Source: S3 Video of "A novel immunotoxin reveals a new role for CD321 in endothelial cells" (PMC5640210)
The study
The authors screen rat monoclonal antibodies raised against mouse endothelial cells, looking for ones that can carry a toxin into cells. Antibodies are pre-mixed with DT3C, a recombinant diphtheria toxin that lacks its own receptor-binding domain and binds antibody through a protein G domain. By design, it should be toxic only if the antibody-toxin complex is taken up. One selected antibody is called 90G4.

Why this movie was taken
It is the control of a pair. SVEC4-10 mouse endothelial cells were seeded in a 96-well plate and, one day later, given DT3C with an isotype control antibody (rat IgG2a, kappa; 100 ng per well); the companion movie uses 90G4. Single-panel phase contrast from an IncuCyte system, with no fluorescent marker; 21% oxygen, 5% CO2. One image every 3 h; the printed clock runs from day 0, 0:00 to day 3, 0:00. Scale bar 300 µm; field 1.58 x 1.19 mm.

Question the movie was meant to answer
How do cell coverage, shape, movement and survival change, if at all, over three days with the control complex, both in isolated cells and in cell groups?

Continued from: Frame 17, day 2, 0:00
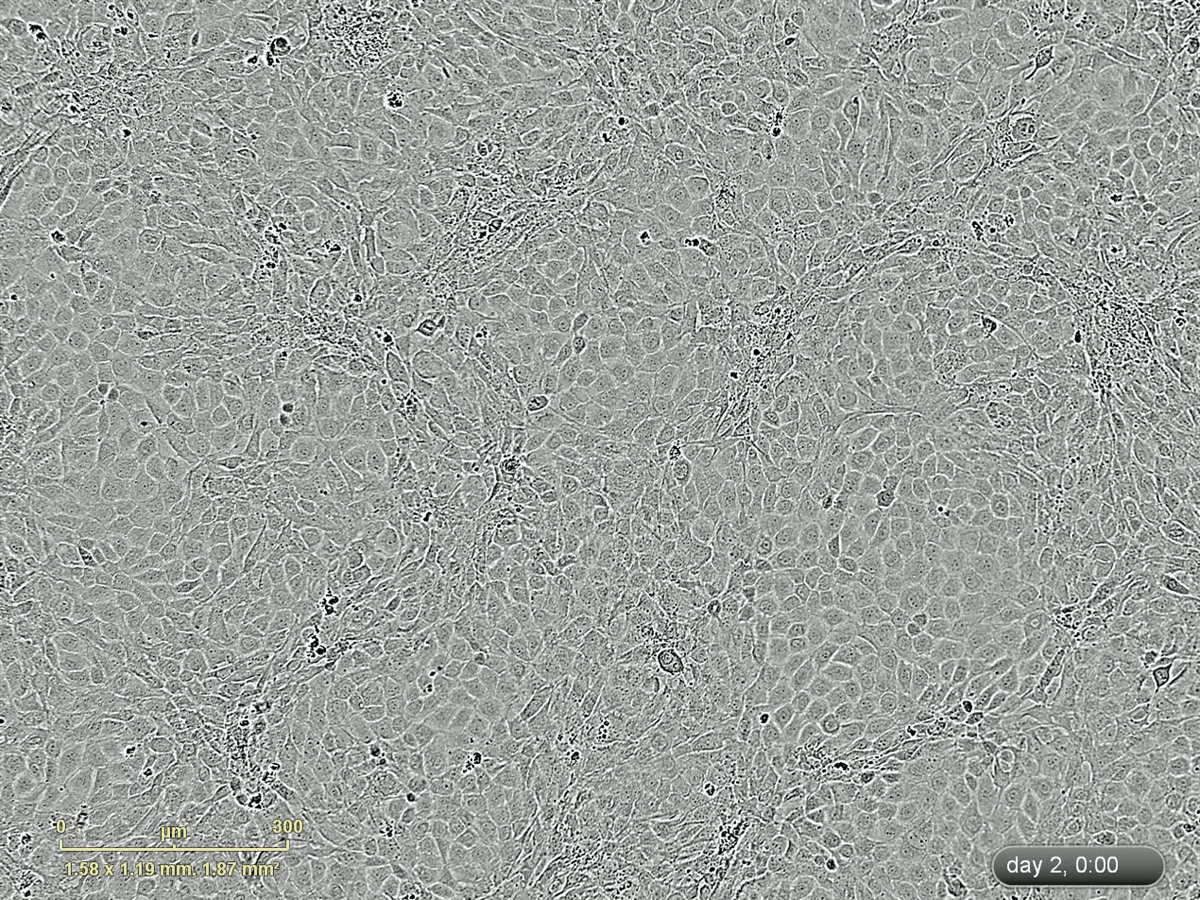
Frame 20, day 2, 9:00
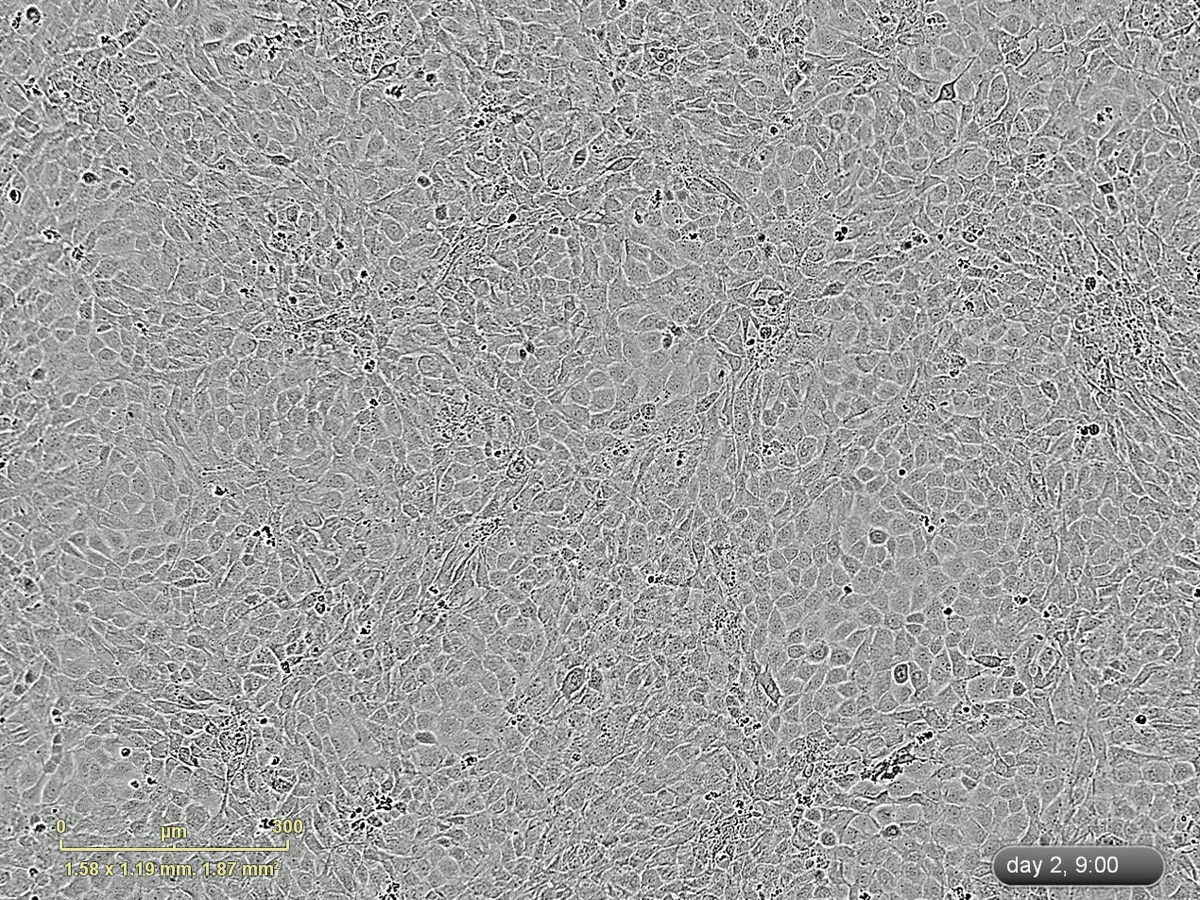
The endothelial sheet stays sealed while its alignment pattern loosens, so cells are still moving and exchanging neighbours at full coverage. The sharp arc over the right-hand patch persists at 2:26, then by 6:00 and 9:00 gives way to a broader field of loosely aligned cells. The dense granular knot at its right end also spreads out among elongated cells. Such relaxation probably reflects cells sliding apart and their material dispersing, rather than band cells dying in place.

Smooth rounded cells within the right-hand patch at 9:00 are consistent with continuing division. Death or uncleared debris now edges upward: compact dark bodies are about a third more numerous at 9:00 than at day 2, 0:00. Fragment clusters recur along the former arc, and a compact one gathers in the lower-right band, perhaps debris collecting between ridges. The large dark-rimmed cell near lower centre is no longer recognisable at its site by 2:26; it could have flattened, moved or detached, but no hole remains.

At 57 h, this scattered turnover still does not resemble a culture-wide shutdown of protein synthesis; the 90G4 companion culture by now carries several times as many dark bodies.

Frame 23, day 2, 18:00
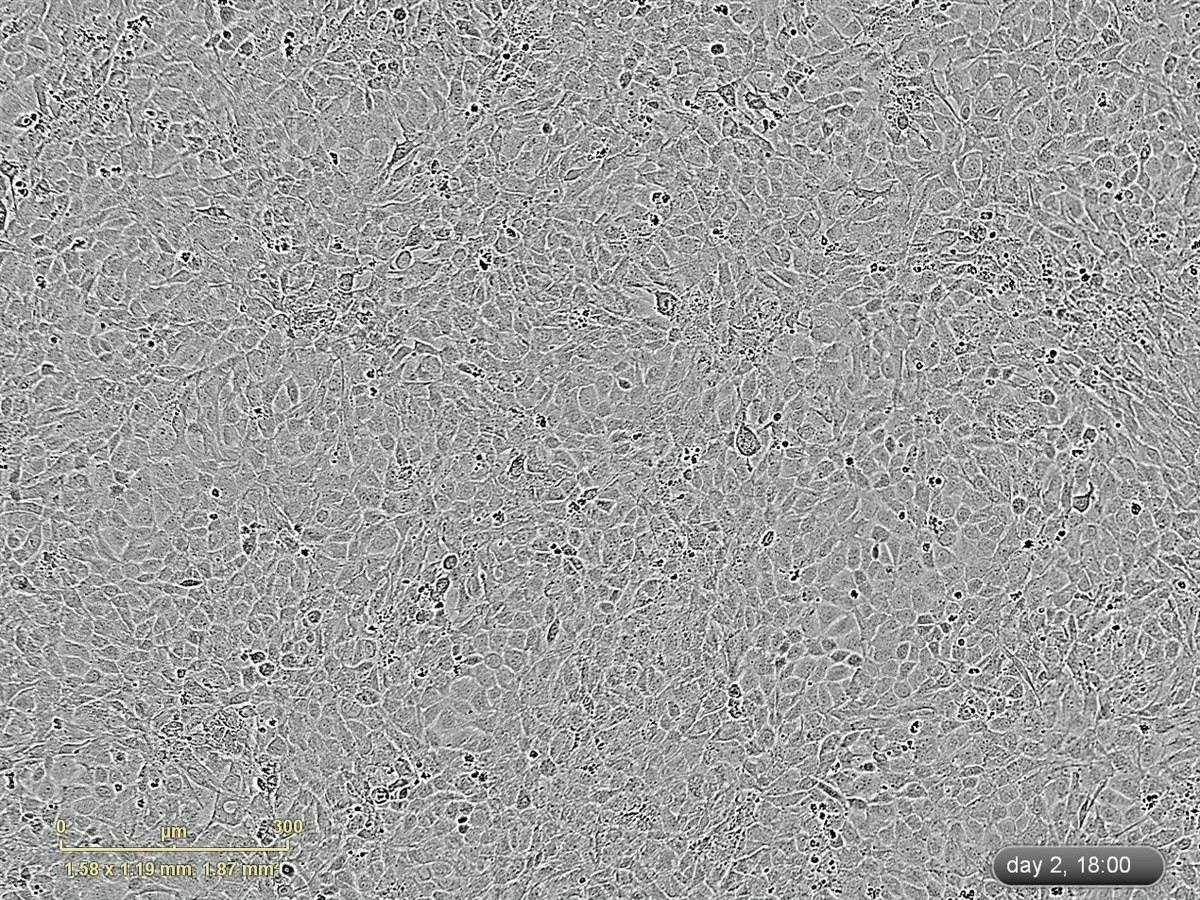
The endothelial sheet stays sealed, but its neighbourhoods are mixing and cell loss or uncleared debris is rising. The oblique bundle above centre loosens by 12:00 and is hard to pick out by 15:00. Large, flat cells near the centre give way to a smaller group among tighter neighbours. Cells are probably sliding past one another and evening out local density, so the contrast between patches and bands fades further.

Dark fragmented bodies increase by about half between 9:00 and 18:00 and spread from the former bands into the cobblestone areas, suggesting more apoptosis or slower clearance. Crowding and ageing medium could explain this, though slow nonspecific toxin uptake remains possible. The compact cluster in the lower-right band has gone by 12:00, which fits loose debris that drifted away or broke up. A few large, dark-rimmed cells, including one right of centre at 18:00, may be rounding up or lifting from the sheet.

At 66 h, neighbours still keep the layer closed despite these losses. In the 90G4 companion culture at this age, strewn debris and bare substrate have replaced the sheet, so this culture shows no comparable intoxication.

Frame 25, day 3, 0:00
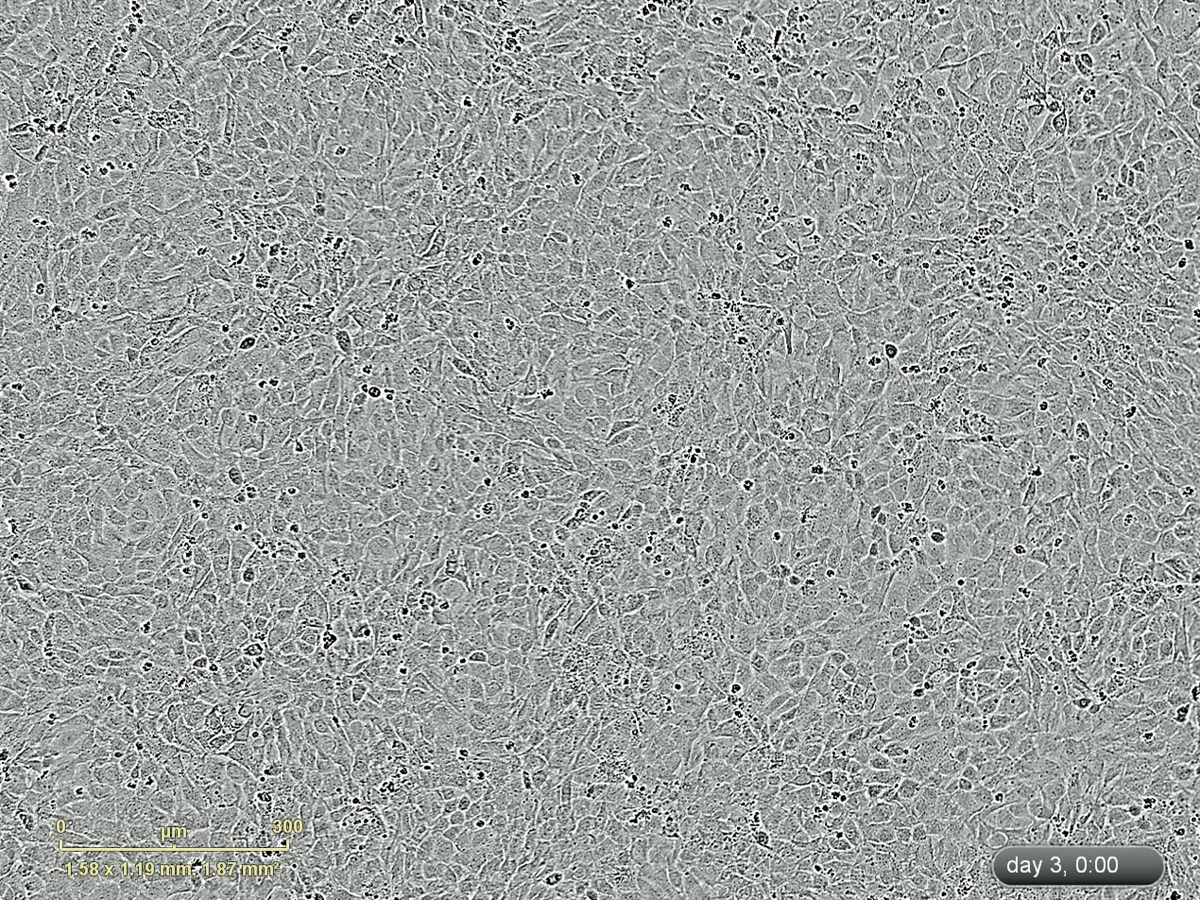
The endothelial sheet ends the three days sealed, but its turnover is now more conspicuous. Small dark bodies are scattered more widely and are about a third more numerous than at 18:00. Granular, vesicle-rich clusters, already present in places at 18:00, now sit among intact cobblestone cells at several sites in the centre and lower centre. These are probably apoptotic fragments, perhaps partly inside neighbours that engulfed them, although vacuolated living cells could look similar. Debris accumulates in a closed well, so this does not directly measure the death rate.

The large dark-rimmed cells do not stay put. The one right of centre has left its place by 21:00, though a smaller dark-rimmed cell about 75 µm away could be the same cell after crawling; another below and left of centre at 21:00 is not recognisable three hours later. Neither leaves a hole, so they moved, respread or detached with neighbours filling in.

Isolated cells and islands have thus merged into one crowded, mobile layer. Over 72 h coverage and repair persist, whereas the 90G4 companion culture ends as debris with only scattered spread cells. This contrast fits little DT3C reaching the cytosol without a targeting antibody. A minor toxic contribution cannot be excluded without a toxin-free culture.

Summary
SVEC4-10 endothelial cells spread, crawl and keep contact with neighbours until they form a sheet. By design, DT3C should block their protein synthesis only if its catalytic domain reaches the cytosol, and the isotype antibody should give it no specific way in.

At day 0, 0:00 the culture is single cells and islands with heaped cores. The heaps flatten from 2:26 and islands merge by 6:00. Coverage rises from roughly two-fifths at the start to two-thirds at 2:26 and nine-tenths at 9:00; the sheet is nearly complete by 15:00 and seals by 21:00. Spreading and migration drive the early gain; division probably adds cells later, since rounded cells with plate-like bars appear.

From day 1 the cells pack more tightly and form aligned bands around cobblestone patches. Two small gaps at day 1, 0:00, each beside a rounded, probably mitotic cell, close by 2:26. During day 2 the bands loosen and the patches mix. Dark fragments, probably apoptotic, are scarcest at day 1, 2:26, creep up to about 105 in the field by day 2, 0:00, then climb faster, to about 140 at 9:00, 215 at 18:00 and 290 at day 3, 0:00. The sheet stays closed.

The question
With the control complex, coverage rises from sparse to nearly complete within 15 h and then holds. Isolated cells stay spread and protrusive early, then become indistinguishable within the sheet. Grouped cells unpack into cobblestone patches, align in bands and keep rearranging. Most cells survive, with scattered loss that grows during day 2.

The movie answers clearly for coverage, shape and collective movement (day 0, 0:00 to 15:00; day 1, 6:00; day 2, 9:00). It answers only partly for survival, because debris accumulates and no death marker is present (day 3, 0:00), and for isolated cells after merging.

What it says about the toxin depends on timing. The 90G4 companion culture also closes its gaps and keeps an intact sheet to about 39 h, so early growth here does not show that toxin stayed out. The cultures part between 39 and 48 h: dark bodies rise from about 105 to over 450 with 90G4 but only from about 90 to 105 here, and the 90G4 sheet then breaks up. The control complex does not cause that collapse. Without a toxin-free well, the pair cannot show that DT3C with the isotype antibody is harmless.

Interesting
1. Heaped cells spread into flat patches within hours, in this well and in the 90G4 well. Adhesion to the dish may overcome cell–cell cohesion. I am fairly sure of the flattening, less of the cause. Vary substrate coating, or block integrins or VE-cadherin, and measure spreading speed.

2. Aligned bands form where islands meet, then dissolve at full coverage. Converging fronts may compress and align cells until neighbour exchange evens out density. Similar bundles form in the 90G4 well before it dies, so banding does not depend on which antibody is present. The pattern is clear; the mechanism is a guess. Track labelled nuclei, map velocity and alignment, and inhibit myosin. Confocal stacks would show whether band cells overlap.

3. Dark fragments build up late without lasting holes. Crowding or ageing medium may raise death while neighbours close each site; slow nonspecific toxin uptake or poor debris clearance could also contribute. A second isotype-control culture from the same study shows a similar late rise in a closed, crowded sheet, so it is not peculiar to this well, but that culture also contains DT3C. I am confident of the increase, unsure of its cause. Compare toxin-free, antibody-only and catalytically inactive DT3C wells using a caspase reporter, with refreshed medium and different seeding densities.

